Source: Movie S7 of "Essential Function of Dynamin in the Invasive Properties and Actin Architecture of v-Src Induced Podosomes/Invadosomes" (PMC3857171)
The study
The authors use knockout, re-expression and light-driven inactivation to test what the GTPase dynamin does in invadosomes, actin-based adhesion structures that can assemble into rings (rosettes), in v-Src-expressing mouse embryonic fibroblasts.

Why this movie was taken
It is part of the photoinactivation series. Dynamin 2 is fused to KillerRed (Dyn2-KR), a red fluorescent photosensitizer that makes reactive oxygen species locally when illuminated, to inactivate the protein fused to it. The cell here is SKO (Dnm1 -/-, Dnm2 LoxP/LoxP, no Cre), so it also keeps its untagged endogenous dynamin 2. It expresses GFP-paxillin, a marker of adhesion structures (invadosomes and focal adhesions). Irradiation lasts 45 s. Panels are unlabelled; judging from the colours, left is GFP-paxillin (inverted grey), middle is Dyn2-KR (inverted grey), right is the merge (paxillin green, Dyn2-KR red). Live widefield imaging at 0.066 Hz, about 15 s per frame, 90 frames, with imaging paused for irradiation. No clock or scale bar is visible in the frames supplied.

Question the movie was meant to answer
When untagged dynamin is also present, what happens, if anything, to the invadosome ring after Dyn2-KR is irradiated?

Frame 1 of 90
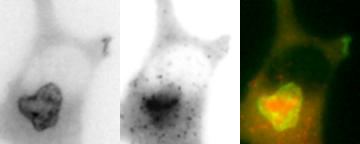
This v-Src-transformed fibroblast has gathered its invadosomes into one closed rosette beside the nucleus, the oval region that both fusion proteins leave dim. In other work, each invadosome is an actin core built by Arp2/3-driven polymerization and linked to the matrix through integrins and scaffolds such as paxillin. Src phosphorylation keeps these units turning over, and a ring persists or expands because new ones form as old ones dissolve. Dynamin 2, a GTPase that severs endocytic necks, also binds actin regulators and is found at invadosomes.

GFP-paxillin marks a lobed ring with a dense rim and patchy interior, and a small streak at the tip of a side protrusion, probably a focal adhesion, where Dyn2-KR shows no matching enrichment. Dyn2-KR overlaps the rosette but is densest in its interior rather than on the rim; in widefield, some of that may be a perinuclear pool above the adhesion plane. Its scattered puncta are probably endocytic sites or vesicles.

The rosette looks intact, presumably before irradiation. Light should damage the tagged dynamin, and perhaps close neighbours, while untagged dynamin 2 remains available. If the ring survives, that pool may be compensating; if it collapses, damaged dynamin may act dominantly, or the oxidants may hit other components.

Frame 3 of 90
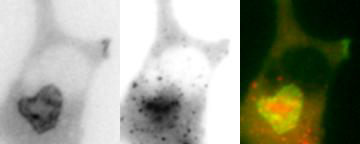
The rosette holds its form over these roughly 30 s: GFP-paxillin keeps the same closed, lobed rim and patchy interior, and the peripheral adhesion stays in place. Individual invadosomes may still be exchanging components, but any gain and loss is too balanced, or too slow, to move the ring detectably.

The Dyn2-KR puncta are more dynamic. Several change strength or position between frames, and a spot near the cell edge beside the rosette becomes more prominent, while one by the nucleus persists throughout. In other cells, dynamin is recruited in a brief burst as a coated pit is cut free, so short-lived spots could be scission events and the lasting one an endosome or cluster; 15 s sampling cannot separate these. The central pool looks slightly weaker and more granular, perhaps through vesicle movement, bleaching or focus.

KillerRed normally bleaches strongly when irradiated, so the surviving Dyn2-KR signal suggests this is still the baseline.

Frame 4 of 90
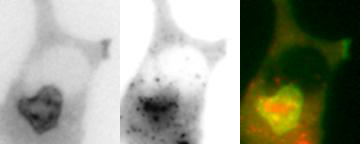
Dynamin 2 keeps redistributing among its small membrane-associated sites while the rosette stays put. The Dyn2-KR spot at the cell edge beside the rosette, prominent one frame ago, has faded, and several spots on the rosette's far side are weak or gone; the one by the nucleus persists almost in place. A rise and fall within a few frames would fit brief recruitment to an endocytic site, but GFP-paxillin is also blurred in this frame, so some spots may simply have left focus. At the cell's lower margin a large, dense Dyn2-KR body, just entering view one frame ago, shows more of itself, too big for a single endocytic site.

The central Dyn2-KR pool is still dense but has dimmed slightly again, about 7% below the first frame, while the thin cell extension beyond the nucleus has not changed. Uniform bleaching would dim both, so the pool is probably dispersing or moving out of focus. GFP-paxillin still outlines the same closed, lobed ring, showing that this local dynamin traffic can proceed without visibly altering invadosome organization over 15 s. Nothing here yet suggests that irradiation has occurred.

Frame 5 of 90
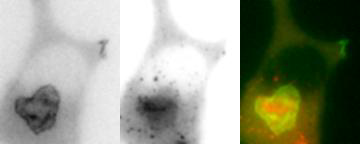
The rosette keeps its architecture, and this frame shows its parts better than before. The cell, ring and adhesion all shift together and GFP-paxillin sharpens throughout, so a refocus and stage movement explain most of the apparent change. Paxillin now resolves into a thin outer rim plus inner bands and patches, one band running toward the lower rim. The rosette is therefore probably a belt of many adhesion units of differing density rather than one uniform ring, although local remodelling cannot be separated from the focus change.

The central Dyn2-KR pool does the opposite: as paxillin comes into focus it dims by about 5% and softens. That supports the idea that part of this dynamin lies above the adhesion plane, probably on perinuclear membranes, rather than in the invadosomes themselves.

The peripheral adhesion resolves into several short plaques, as expected where integrins anchor a protrusion. A small Dyn2-KR spot is distinct at that tip, near where a fainter one lay two frames ago, possibly a recurring endocytic site near the adhesion.

Dyn2-KR remains dense centrally and the spot by the nucleus is still there, so nothing resembles the strong bleaching that irradiation should cause.

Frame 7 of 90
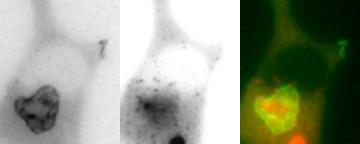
The rosette is remodelling internally while its outline holds, the first fairly clear sign of adhesion turnover here. The oblique GFP-paxillin band near the lower rim breaks up over these two intervals, and paxillin instead forms a thin arch that separates the lower lobe from the paler interior. Neighbouring dense patches stay in place, so focus alone is an unlikely cause. Probably some adhesion units disassembled as others formed or recruited paxillin nearby.

Dynamin 2 also redistributes. The lasting Dyn2-KR spot beside the nucleus gives way to several weaker puncta, favouring a vesicle cluster or dividing endosome over one fixed structure. The spot at the protrusion tip did not persist, so it says little about that adhesion. The large Dyn2-KR body at the lower margin, until now only partly in view, moves in far enough to show a rounded outline without matching paxillin; it may be a large endosome, a fusion-protein aggregate or something lying over the cell.

The central Dyn2-KR pool has declined about 15% since the first frame, but gradually, and far too little to be the irradiation. This remodelling therefore most likely reflects baseline turnover.

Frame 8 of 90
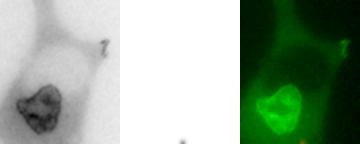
Irradiation has now happened. KillerRed signal collapses across the cell: the central Dyn2-KR pool and every punctum drop out of view together, which trafficking could not do. That confirms the earlier frames as baseline. Bleaching shows that the photosensitizer reacted and presumably released oxidants next to the tagged dynamin, but it does not measure how much dynamin activity was lost, and the display hides any faint signal that remains. Only the large rounded body keeps a visible remnant, consistent with very dense fusion protein, perhaps an aggregate.

The rosette survives this first step. GFP-paxillin still marks a closed, lobed ring of about the same area, and the plaques at the protrusion tip remain, so there is no immediate general loss of adhesions. Inside the ring, paxillin is redistributed into denser upper and lower patches around a pale centre. The lobe on the side away from the protrusion is lower, so the indentation toward the nucleus is a little shallower, and the outline slightly rounder. With the 45 s pause, this probably continues the earlier turnover, though slight defocus contributes. Untagged dynamin 2 may be sustaining the ring, but a delayed collapse is still possible.

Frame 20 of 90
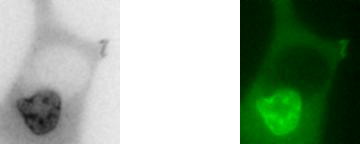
The rosette keeps remodelling over the roughly 3 min after irradiation instead of collapsing. The indentation facing the nucleus fills in gradually: GFP-paxillin spreads beyond the old concave rim, part of which remains as a dense patch just inside the new, softer margin. The neighbouring upper lobe draws back slightly, so the outline becomes rounder. Probably new adhesion units formed on the concave side while others were lost at the lobe, although relaxation of tension around the ring could contribute. The lower paxillin bands also rearrange into separate dense patches around a still paler centre.

Dyn2-KR does not visibly recover, as expected if most of its chromophore is permanently bleached; the rounded body shifts at the lower edge and, within about 2 min, is no longer visible. The protrusion's plaques persist.

Continued turnover without visible tagged-dynamin signal fits compensation by untagged dynamin 2, but incomplete inactivation could look the same.

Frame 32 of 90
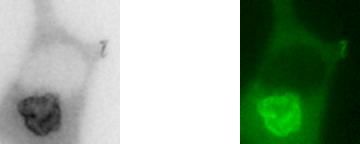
The rosette is still alive and turning over about 6 min after irradiation, reshaping by local gain and loss while staying closed. On the side facing the nucleus, the broad dome draws back to a smaller lobe over the first minute or so, and its dense inner GFP-paxillin patch dissolves. The shoulder beside it then fills outward more gradually, turning the remaining concavity convex. Such opposite movements in neighbouring segments argue against uniform tension relaxation and fit adhesion units assembling in one stretch while disassembling in another. The rounder outline noted earlier was therefore a passing stage.

Inside, the separate lower patches link into a V-shaped band that hems in the paler centre, and one dense patch in it persists throughout, so units probably differ in lifetime.

Dyn2-KR stays bleached and the protrusion's plaques hold. No delayed collapse has appeared, which strengthens the case for untagged dynamin 2 compensating, though incomplete inactivation remains possible.

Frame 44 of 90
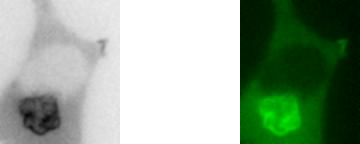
About 9 min after irradiation the rosette remains closed and is becoming more compact, still turning over rather than falling apart. The small lobe facing the nucleus flattens within the first minute or so, leaving a straighter margin. The lobe on the far side from the protrusion then blunts more slowly, making the notch beneath it shallower. Adhesion units are probably being lost at these convex stretches faster than new ones extend them, although contraction of the belt could contribute.

Inside, the V-shaped band does not last: its two arms separate, and GFP-paxillin concentrates into two dense patches with a paler gap between them, above a thin but continuous lower rim. The long-lived patch is one of these, but it grows and changes shape, so it is probably a site of repeated assembly rather than a fixed structure.

Dyn2-KR remains bleached. The protrusion's plaques are still anchored, with only a modest change of shape. Sustained remodelling makes delayed collapse less likely, but does not separate compensation by untagged dynamin 2 from incomplete inactivation.

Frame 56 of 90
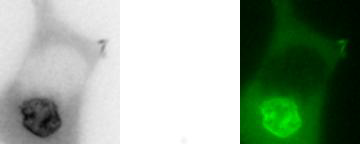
The rosette is still turning over about 12 min after irradiation, now rounding up and shifting away from the nucleus by about 6% of its diameter. The squared corner facing the nucleus and the protrusion draws back gradually, as the lower flank on the protrusion side pushes out modestly. The plaques at the protrusion tip stay in place, so this is not stage drift; probably adhesion units are lost on the nuclear side and added opposite, although the belt could also be sliding or relaxing.

Inside, the two dense GFP-paxillin patches outlast this reshaping. The one on the protrusion side lengthens, then merges more with the flank, while the other changes shape and loses a little density but stays in place. The ring's interior is thus organized around two persistent sites even while its margin moves, probably because adhesion units keep assembling there.

The faint spot at the lower edge in the Dyn2-KR channel, seen only in the last two frames, is probably the rounded body's remnant returning; tagged dynamin has not visibly recovered elsewhere. Continued ring renewal remains consistent with compensation by endogenous dynamin 2, without proving it.

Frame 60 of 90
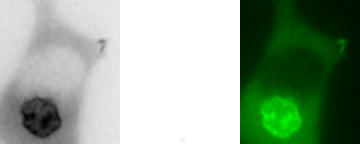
The rosette keeps its overall size and position over this minute, about 13 min after irradiation, while its margin is still being remodelled locally. On the side facing the nucleus, the flattened GFP-paxillin rim rises into a low peak within one frame and holds it, with a fine arch just beneath at first. The small spur on the flank away from the protrusion is drawn in at the same time. A few adhesion units were probably added at the peak and lost at the spur, although the belt could also have flexed. The inward retreat on the nuclear side has therefore paused or locally reversed.

Inside, both dense paxillin patches persist in the same places, with only small changes of outline from frame to frame, so they remain favoured adhesion sites while the margin shifts.

The protrusion's plaques remain anchored. Dyn2-KR shows only the faint remnant at the lower edge, so this short interval adds no new evidence on compensation versus incomplete inactivation.

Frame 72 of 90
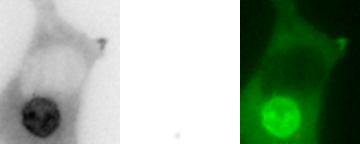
The rosette rounds up over these 3 min, reaching about 16 min after irradiation as a smooth, closed ring of almost the same area and position. The corner on the flank facing the protrusion holds at first, then draws in, while the low peak facing the nucleus broadens into a dome. Adhesion units were probably lost at the corner and added along the shoulders, although a change in tension around the belt could also even out the margin. Slight defocus softens the rim but would not remove a corner.

A small GFP-paxillin spot appears just outside the nuclear-side rim and ends up closer to it, fading once along the way. It may be an isolated invadosome or a tiny adhesion joining the ring, or a mobile vesicle. Inside, both dense paxillin patches persist, the one on the protrusion side becoming more diffuse.

The protrusion's plaques stay anchored but partly merge. In the Dyn2-KR channel only the remnant is visible; it moves slowly toward the rosette from the lower margin and strengthens unevenly, probably by coming closer to focus. Ring survival therefore still does not imply tagged-dynamin recovery.

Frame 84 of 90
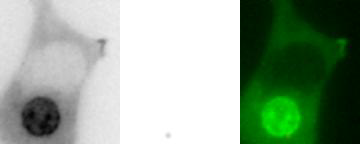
The rosette now holds nearly steady about 19 min after irradiation: it stays a rounded, closed ring of about the same size in the same place, while its interior still turns over. Both dense GFP-paxillin patches persist. The one on the protrusion side tightens, stretches obliquely, then becomes compact again, so adhesion units probably assemble and dissolve there repeatedly, though focus may contribute.

The small paxillin spot seems to leave the nuclear-side rim and move over or under the nucleus, strongest late in the interval. If it is one object, it is more likely a vesicle or other mobile body than the invadosome joining the ring I suggested. At the protrusion tip, the plaque lengthens along the cell edge, probably as the anchored adhesion remodels under tension.

The Dyn2-KR remnant drifts steadily to just beneath the rosette's lower rim, without visible disruption there. Nowhere else does tagged dynamin recover. The sustained ring fits compensation by endogenous dynamin 2, but the extent of inactivation remains unmeasured.

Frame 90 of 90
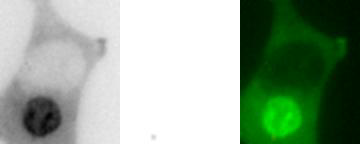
The rosette ends the recording, about 20 min after irradiation, as a closed, rounded ring of nearly unchanged size and position, still turning over inside. The two main dense GFP-paxillin patches persist; the one on the protrusion side fluctuates between compact and oblique, finally reaching toward the lower rim, which fits repeated local assembly and loss. The paler parts of the interior become almost as dense as the rim, but focus declines over this interval, so this is not clear filling. The same blur probably explains most of the broader, fainter look of the plaque at the protrusion tip, which stays anchored.

A small paxillin spot over or under the nucleus reappears for a few frames, then fades to faint specks, fitting a vesicle better than an invadosome. The Dyn2-KR remnant continues along the lower rim, away from the protrusion side and faster than before, without visible disruption there.

In this cell, irradiation caused neither acute nor delayed ring collapse. In the same study's companion recording of a cell lacking untagged dynamin, the same treatment removes the ring within about 7.5 min. Endogenous dynamin 2 therefore probably compensates here, and strong dominant or general oxidative damage is unlikely; one cell of each kind cannot exclude a difference in how much dynamin was inactivated.

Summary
The v-Src-transformed fibroblast keeps a closed rosette of invadosomes beside its nucleus. In other work, such rings persist because Src signalling keeps units dissolving while Arp2/3-driven actin assembly builds new ones; dynamin 2 is thought to act through actin regulators and membrane.

During the baseline (frames 1–7, about 1.5 min), GFP-paxillin marks a lobed ring whose inner bands already rearrange. Dyn2-KR concentrates over its interior, probably partly above the adhesion plane, and in changing puncta, probably endocytic; the central pool declines gently, by about 15%.

By frame 8, irradiation has bleached Dyn2-KR below visibility almost everywhere, but the rosette survives. Over the next 6 min (to frame 32), neighbouring stretches of rim extend and retract while inner bands form and dissolve. By about 12 min the ring has moved away from the nucleus by roughly a seventh of its diameter, and by 16 min (frame 72) it has lost its lobes and become round and about 12% smaller in area than just after irradiation. It then holds nearly steady until about 20 min (frame 90), with paxillin patches still shifting inside. Adhesions at the protrusion tip persist but remodel. Tagged dynamin signal does not visibly return, apart from a small moving remnant.

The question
The ring does not collapse after Dyn2-KR irradiation when untagged dynamin 2 is present. Dyn2-KR is visible in frame 5 and gone in frame 8, while GFP-paxillin still marks a closed ring in frames 8, 32, 60 and 90, with its enrichment over the neighbouring cytoplasm staying near 1.8- to 1.9-fold. The ring remodels and rounds up, but the short baseline cannot show whether irradiation contributed.

The study's companion recordings give the comparison. In a cell lacking untagged dynamin (Movie S4), the same treatment closes the ring's centre within about 2.5–3.5 min and removes the ring by about 7.5 min, while focal adhesions remain. With KillerRed alone (Movie S5, dynamin-containing cell) or dynamin 2 on a red protein not designed as a photosensitizer (Movie S6, no untagged dynamin), rings persist. Together these favour compensation by endogenous dynamin 2 and argue against strong dominant or general oxidative damage. Bleaching does not measure lost dynamin activity, the display hides faint residual signal, and this is one cell per condition, so a smaller dose of inactivation here remains possible.

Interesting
1. The rosette changes from lobed to round and smaller (frames 5, 60, 90). In Src-transformed fibroblasts, concave rosettes are linked to polarized myosin II contractility, and a myosin inhibitor leaves small, symmetric ones (PMC5765046), so a local fall in contractility is possible; balanced assembly and loss, or mild dynamin impairment, could also do it. Irradiation need not be the cause: the GFP-actin ring in dynamin-containing cells (Movie S3, no irradiation) also shrinks and changes shape, whereas the already round KillerRed-alone ring stays almost constant. The shape change is clear, its cause uncertain. Imaging actin and myosin light chain in more irradiated and unirradiated cells would test this.

2. Dense GFP-paxillin patches recur inside the ring (frames 44–90), although their shapes fluctuate. They may be favoured assembly sites rather than fixed adhesions. I am fairly sure they persist, less sure of renewal, because focus varies. FRAP and TIRF imaging with an actin marker would test this.

3. One Dyn2-KR body keeps a faint signal after bleaching, leaves view within 2 min, and a similar spot returns about 12 min after irradiation and moves along the lower rim (frames 60, 90). It could be an aggregate or endosome carried by the cell, or debris. Its identity is uncertain, as is its continuity with the baseline body. Endosomal markers, confocal sections and microtubule depolymerization could distinguish these.

